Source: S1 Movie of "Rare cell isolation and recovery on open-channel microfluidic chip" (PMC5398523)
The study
The authors build a device for handling rare cells, mainly circulating tumour cells (CTCs), in diluted whole blood. A syringe pump draws blood through a hydrophilic PDMS chip with an open top. Micropillars stand in a hexagonal pattern, each hexagon enclosing a pocket. The design is meant to sort cells by size. They test it with blood from tumour-bearing mice and from patients.

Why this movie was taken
It shows the chip in operation. Green marks CTCs, probably EGFP-expressing human gastric cancer cells (GCIY-EGFP); the caption does not state the sample. Other blood cells may be unlabelled. The white dashed line is drawn on and marks the air–liquid interface (meniscus). Above it is a blood layer, flowing both over the chip and in its channels; below it is air, with blood flowing only in the channels. Single view, no clock or scale bar; frame interval not given. The chosen design has 18 µm pillars, 7 µm gaps and pockets about 32 µm wide.

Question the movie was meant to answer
How do green cells and other blood cells move on the chip, and where does each end up relative to the dashed line and the pillars?

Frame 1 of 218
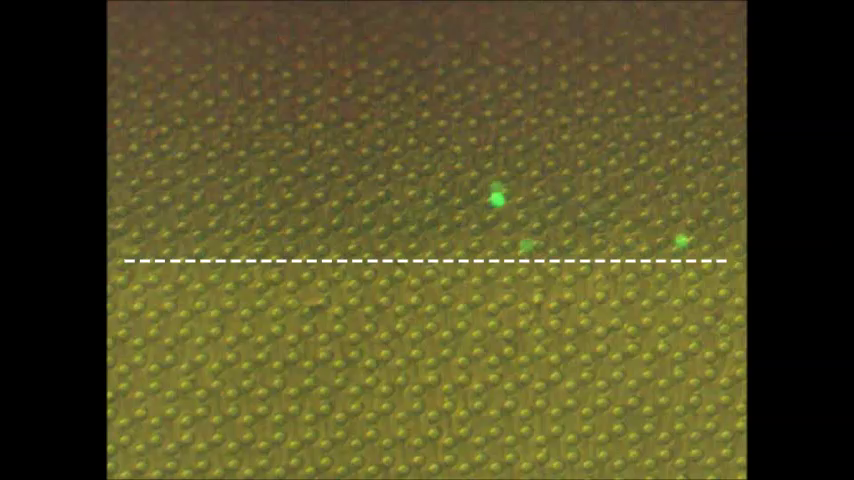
Tumour cells in diluted blood are being sorted here by whether they can follow the fluid through narrow gaps. A pump draws blood through an open chip whose 18 µm pillars stand about 7 µm apart. Red cells are thin, flexible discs that fold through such gaps, and most leukocytes can deform enough to follow. Cultured breast and prostate carcinoma cells are larger, near 18–21 µm against about 9 µm for leukocytes, though patients' own CTCs can be much smaller [PMC7782084]. Tumour-line cells also pass constrictions more slowly than blood cells of similar size [PMC4683468]. Where the blood layer thins to the meniscus, surface tension should add a barrier: a cell taller than the remaining film would have to deform the air–liquid surface to go on. The movie tests whether tumour cells stop there while other blood cells pass.

At the start, all the clearly visible labelled cells, probably EGFP-expressing gastric cancer cells, lie on the blood-layer side. Two are about one pillar spacing short of the meniscus, and a brighter one sits further back with a dimmer signal touching it, perhaps a second cell or motion blur. Each looks about as wide as a pillar, so wider than a gap, though glow exaggerates its size. Dense blood darkens and reddens the far part of the layer, while faint streaks between the pillars beyond the meniscus suggest unlabelled cells flowing in the channels. One frame cannot show whether the labelled cells are held or still moving.

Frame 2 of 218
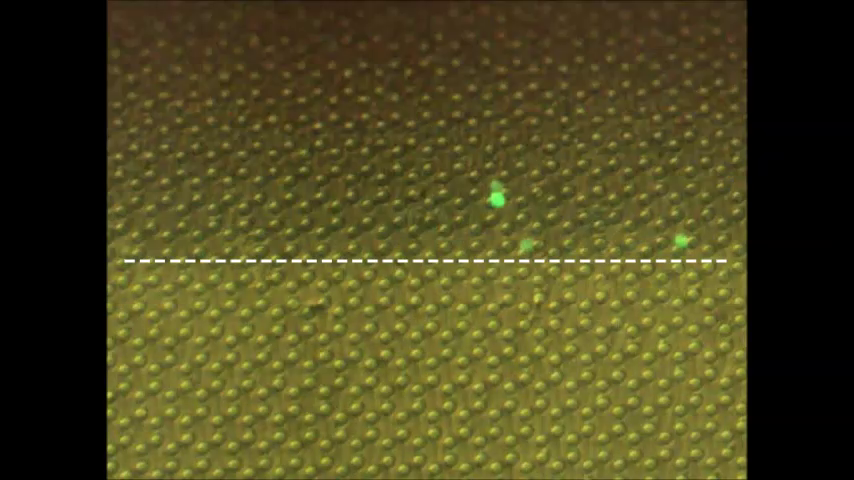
The green cells hold their places over this single, untimed step: the two nearest the meniscus and the bright one further back all sit against the same pillars as before. The dim signal touching the bright cell also keeps its shape and position, so motion blur now looks unlikely. It is more probably a second, weakly fluorescent or out-of-focus cell lodged behind the first, though a stationary glow artefact remains possible.

If blood is flowing past them, as the shifting fine texture between pillars hints, something must be balancing its drag, probably contact with pillars or, for the pair at the film's edge, the meniscus itself. The bright cell sits several pillar rows short of the line, so the meniscus may not be what holds it. The interval is too short to separate trapping from slow drift. The blood layer's overall darkening looks like an exposure or compression change, not reliable evidence of more red cells arriving.

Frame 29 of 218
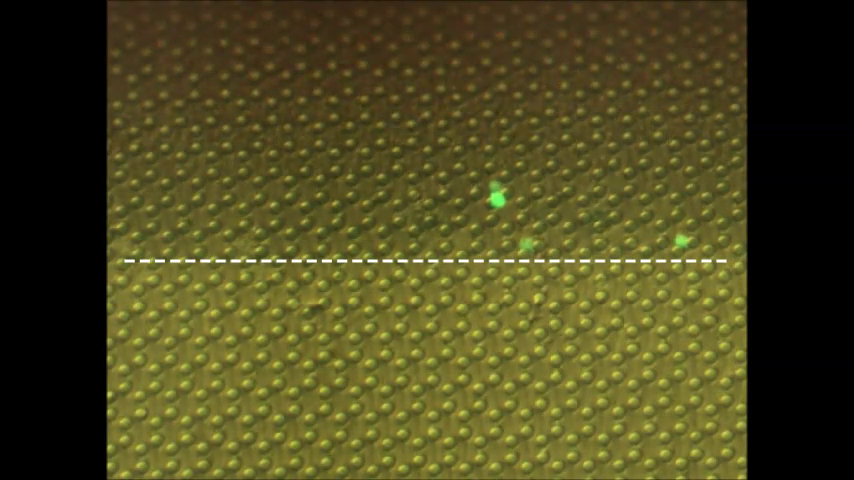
The tumour cells are being held rather than drifting slowly: through 27 more frames all three bright bodies keep their places against the same pillars to within about 1 µm. Each sits at the narrow gap between two neighbouring pillars, where a cell about 20 µm across would have to squeeze to go on.

The dim signal touching the bright cell is less fixed. It begins to swing sideways around the upstream face of the bright cell, by roughly 2 µm, which a fixed glow artefact would not do. A second, weakly fluorescent cell resting loosely against the first is likelier.

The bright cell is held some 85 µm short of the line, so it need not touch the film's edge to stop. A gap too narrow for its nucleus, sticking to the PDMS, or a sloping liquid surface pressing from above could each do it; for the other two, surface tension at the edge may add to pillar contact.

Holding against drag requires flow, and that remains weakly shown: faint streaks flicker between pillars, but no unlabelled cell can be followed across the line. Some of the shifting texture I took earlier as a hint of flow was probably compression, since the pillars now look cleaner.

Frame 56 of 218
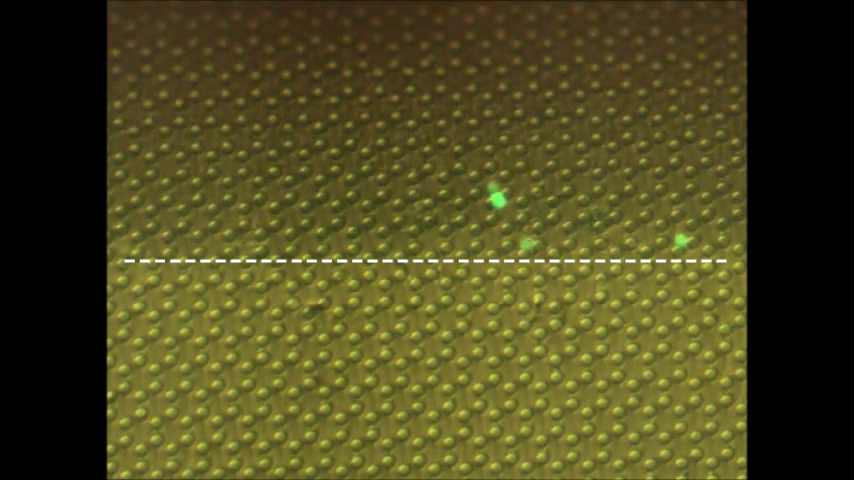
The tumour cells remain trapped over these 27 frames, but the bright one is not rigid. Its body, nearly round before, starts to lengthen and narrow along the line that runs through the gap between its two pillars, and its centre edges less than 1 µm downstream. Drag is probably beginning to push it through the gap. The dim signal behind it goes on swinging the same way, by about 2 µm more, staying in contact. This gradual shift, different from that of the bright cell, favours a second, weakly fluorescent cell, loosely attached or resting against the first. Flow splitting around the bright cell could nudge it this way.

The two cells near the meniscus show no lasting change in shape or position. The edge of the blood layer itself seems to draw back a few micrometres toward the deep side, a change still small enough to need confirmation.

No tumour cell has crossed the line. Faint streaks persist between pillars, but no unlabelled cell can be tracked, so passage of the other blood cells remains unproven here.

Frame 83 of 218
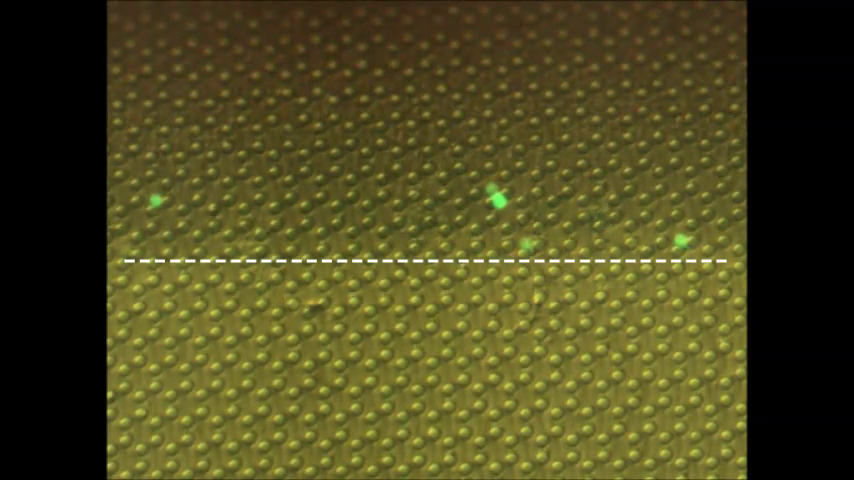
A fourth tumour cell now shows that the blood layer flows toward the meniscus and that arriving cells are stopped before reaching it. The cell enters from the deep, dark part of the layer and crosses many pillar rows nearly straight, roughly doubling its speed to about 30 µm per frame. It moves far too freely for something squeezing through 7 µm gaps, so it is probably riding above the pillars. Speeding up fits liquid drawn through a thinning film.

The cell then stops in two steps. It brakes abruptly over the shoulder of a pillar, creeps around it for about five frames, slips free, moves one row on, and comes to rest at the gap between two neighbouring pillars, level with the long-held bright cell. It has not moved for the last few frames. Its blurred glow becomes compact as it slows and probably settles toward the pillar plane. A film thinned to about a cell's height, pressing cells onto the pillars, would explain capture some 85 µm short of the line.

The bright cell grows more elongated through its gap and creeps about 1 µm further. The blood layer's edge continues to recede slightly. None of the tumour cells has crossed the line.

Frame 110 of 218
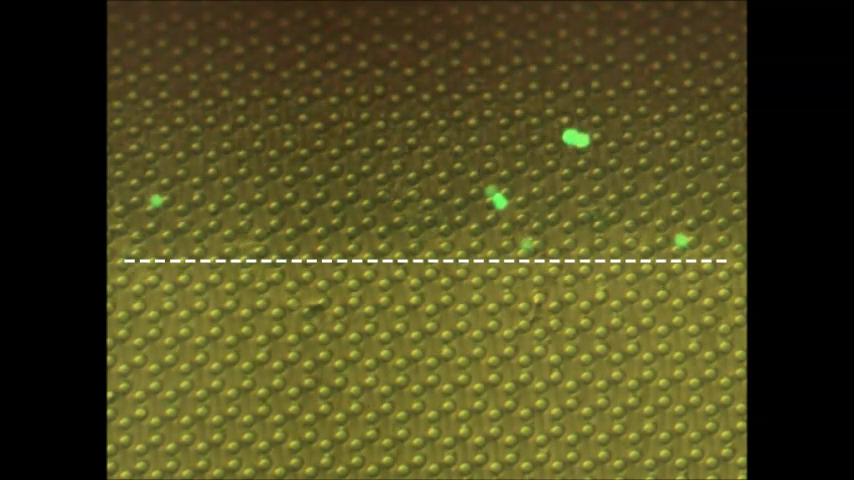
A joined pair of tumour cells is carried toward the meniscus and is already being stopped, while the fourth cell keeps its place at the same gap throughout, confirming that it is trapped.

The pair enters from the deep part of the layer and crosses many pillar rows almost straight, gradually speeding up to about 20 µm per frame. Over the last three frames it brakes hard, to less than a quarter of that, while still several rows behind the nearest held cells. Lying broadside to the flow, it is far wider than a 7 µm gap and covers pillars as it passes, so it is very probably riding over them.

The two lobes travel together but rotate: one leads at entry, the pair comes square to the flow, and then the other leads by up to about 27°. As it brakes, the trailing lobe starts to swing forward. This suggests that the leading lobe has touched a pillar first, and that the lobes adhere firmly, as a small cluster or as daughters of a recent division. The glow sharpens as the pair slows, partly from less motion blur.

The earlier cells remain held; the bright one creeps about 1 µm more through its gap.

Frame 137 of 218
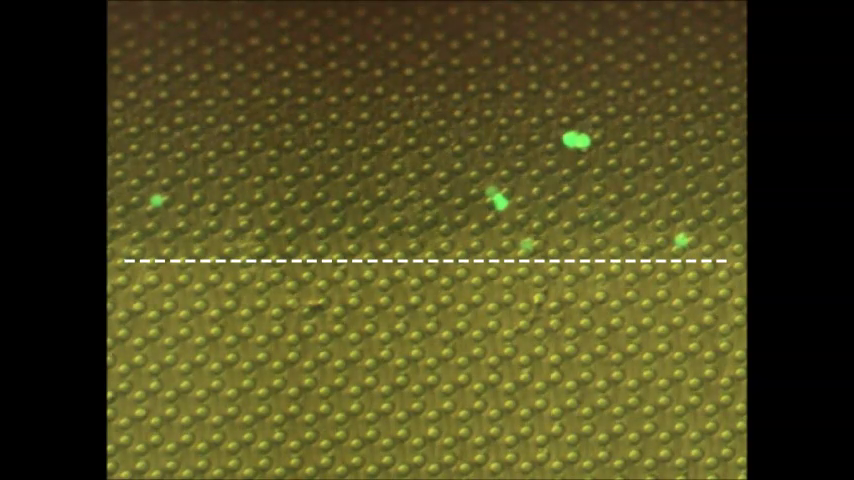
The tumour-cell pair has now stopped, completing the capture that had begun. It advances only about 3 µm in the first few frames, then makes no further downstream progress.

The two lobes do not stop together. The leading lobe barely advances, with a pillar edge showing just downstream of it, while its partner finishes swinging forward until the pair lies within about 8° of square to the flow. Probably the first lobe caught on that pillar and drag pivoted the other around it. The lobes stay joined, which supports firm adhesion. Each lobe now covers one of two neighbouring pillars, whereas the single cells sit at the gap between two. The pair is therefore probably held on or above the pillar tops.

The pair rests about 170 µm from the line, several rows upstream of the single cells. A film thinning toward the meniscus would press taller objects onto the pillars sooner, and these lobes look slightly larger, though glow exaggerates them. A chance snag or sticking to PDMS could do the same.

The bright cell creeps about 1 µm further and now looks narrower between its two pillars than beyond them, as expected of a cell pinched in a gap. None has crossed the line.

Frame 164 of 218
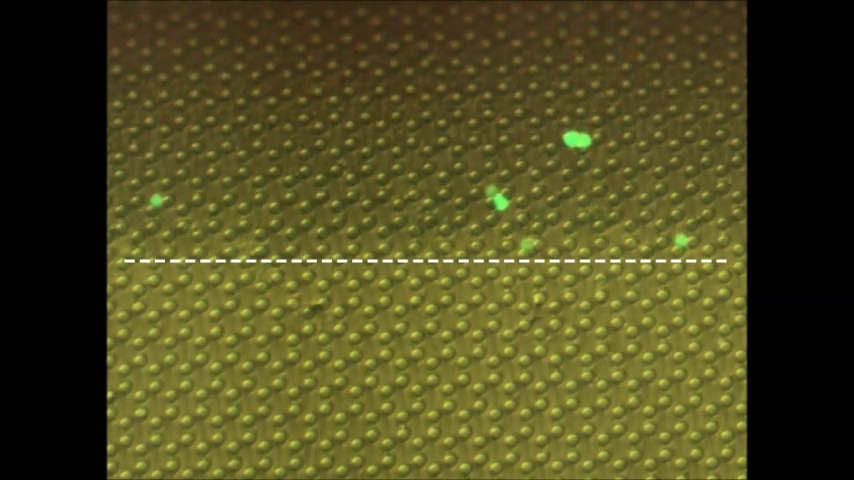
The tumour-cell pair stays captured, which strengthens the reading that its halt was a real arrest and not a pause. It makes no downstream progress and stays over the same pillars, still nearly square to the flow, and neither lobe pivots further or separates. It does slide sideways by about 1 µm relative to the pillars, so contact resists the flow direction better than the lateral one. The position otherwise looks stable, with drag on the two lobes balanced by pillar contact and perhaps by the liquid surface pressing from above.

The other single cells stay put, and the dim companion behind the bright cell shows no further swing. The bright cell moves less than 1 µm and keeps its pinched outline. None has crossed the line.

The edge of the blood layer goes on drawing back and now lies close to the level of the two cells nearest the line, which do not follow it. The gaps they sit at are probably enough to hold them.

No new tumour cell arrives to report the flow, so continued drag is assumed here. The faint texture between pillars still yields no trackable unlabelled cell, leaving passage of the other blood cells undemonstrated.

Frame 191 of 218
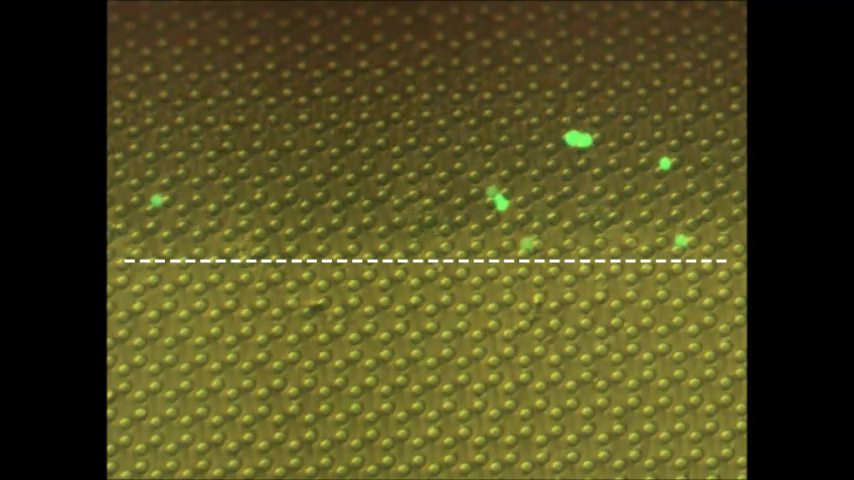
A fifth single tumour cell arrives, confirming that flow toward the meniscus continues and that the held cells are still under drag, which I could previously only assume. It enters from the deep layer, runs almost straight and roughly triples its speed to nearly 30 µm per frame. It then brakes within a few frames and comes to rest about two rows beyond the pair, at the gap between two neighbouring pillars. It stays there. Its dim, flow-stretched glow becomes bright and compact as motion blur ends. Speeding up fits liquid squeezed through a thinning film, followed by contact once the film nears cell height.

The newcomer stops at the same kind of gap as the other single cells, so gaps set where in the lattice a single cell rests. Which row it stops in varies: it looks no larger than the bright single cell yet stops farther from the meniscus, so size alone does not set capture position. Local snagging, stiffness or an uneven film probably contributes.

The bright cell creeps another 1 µm or so through its gap, and the pair slides a similar distance sideways. None has crossed the line, and unlabelled cells still cannot be tracked.

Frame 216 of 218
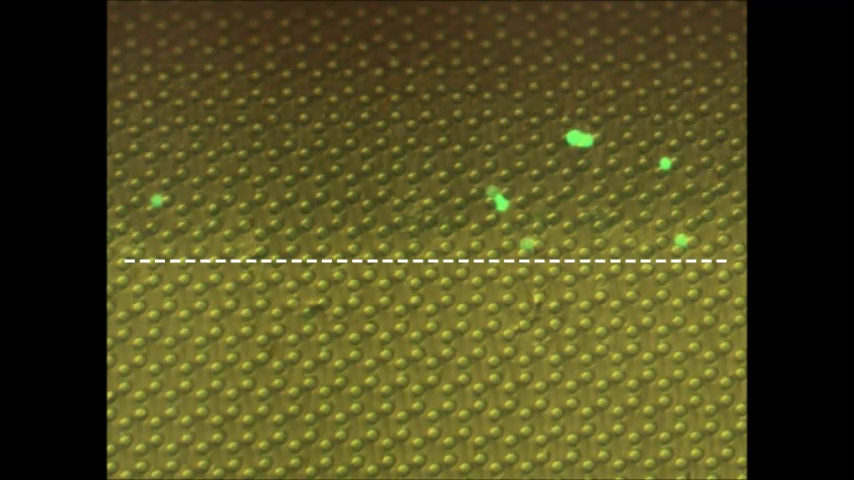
The tumour cells remain captured to nearly the end of the movie, and the newest arrival has now passed the test of time: it stays at the same gap, so its sharp stop was an arrest rather than a pause. The pair is held against the flow but not locked. It slides about 1 µm more sideways and tilts by a few degrees while the pillars around it stay still. No new cell arrives, so continuing flow is again assumed.

In total, five single cells, the joined pair and a probable dim companion lie on the blood-layer side of the drawn line, from about 20 to 170 µm short of it, and none has been seen crossing. That scatter suggests a capture zone rather than one sharp barrier, probably where a thinning film presses cells onto the pillars, with gaps, local snagging or adhesion fixing each position.

The visible edge of the blood layer has drawn back by roughly 25–35 µm since the start, to about the level of the two cells nearest the line or just behind them. They have not moved, so they do not need the meniscus downstream to hold them. The film's height is not visible, so its role remains inference. Passage of the other blood cells, the second half of the sorting claim, is never directly resolved here.

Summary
The chip sorts cells by drawing diluted blood toward a meniscus over closely spaced pillars. Deformable blood cells should continue through the channels. Tumour cells, too wide for the gaps, probably ride above the pillars until the thinning film presses them down; film height is not visible.

Three tumour cells, probably EGFP-expressing, are already held at frame 1, one with a dim neighbour. A fourth cell arrives between frames 56 and 83: it speeds up, brakes at a pillar at frame 74, slips one row on, and is at rest by 80. A joined pair arrives between 83 and 110, is braking hard by 109, and stops by about 113. A fifth single cell arrives and stops between 164 and 191. All remain on the blood-layer side of the drawn line at frame 216.

Capture is not rigid. The bright cell creeps about 6 µm between frames 1 and 216 and changes from nearly round to a pinched, elongated form between two pillars. The pair slides about 5 µm sideways between 110 and 216 while the pillars stay still. Meanwhile the visible edge of the blood layer recedes by roughly 25–35 µm.

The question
The movie answers this partly. For tumour cells the answer is clear: they travel toward the meniscus, stop, and none is seen crossing the line. Frames 83, 110–137 and 191 show arrivals and arrests; frames 1, 29, 164 and 216 show retention. The single cells come to rest at the gap between two neighbouring pillars; the pair lies over two neighbouring pillars. They stop about 20 to 170 µm short of the line, so the line marks the far side of a capture zone. How deep each cell sits among the pillars is unresolved, as is the cause of arrest.

For other blood cells the answer is not shown. Dense blood stays upstream and faint streaks appear between pillars, but no unlabelled cell can be followed across the line.

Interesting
1. The bright cell is slowly drawn out through a gap (mainly 43–191). Passage may be a slow creep rather than a yes-or-no block, so long runs could lose cells. The shape change is fairly certain; that the nucleus limits it is a guess. Test with a nuclear dye, longer imaging, and softening cells with an actin inhibitor. Its dim neighbour, which swings around it between frames 1 and about 120, is probably a weakly fluorescent attached cell; nuclear, CD45 and viability stains would tell.

2. The joined pair rotates in flow, pivots as it stops (109–113) and stays attached. Clusters may arrest by one cell snagging while adhesion holds its partner. The pivot is clear; adhesion strength is a guess. Test with E-cadherin labelling, calcium chelation and faster imaging.

3. All three arrivals speed up before braking, and similar-looking single cells stop at different rows. The two cells nearest the line stay put as the film edge draws back past or level with them, so a meniscus downstream is not needed to keep them. Stiffness, nuclear size, adhesion to PDMS or uneven film may set each position. The scatter is clear; its cause is not. Test by mapping film height, comparing beads with cells, and coating the PDMS against adhesion.

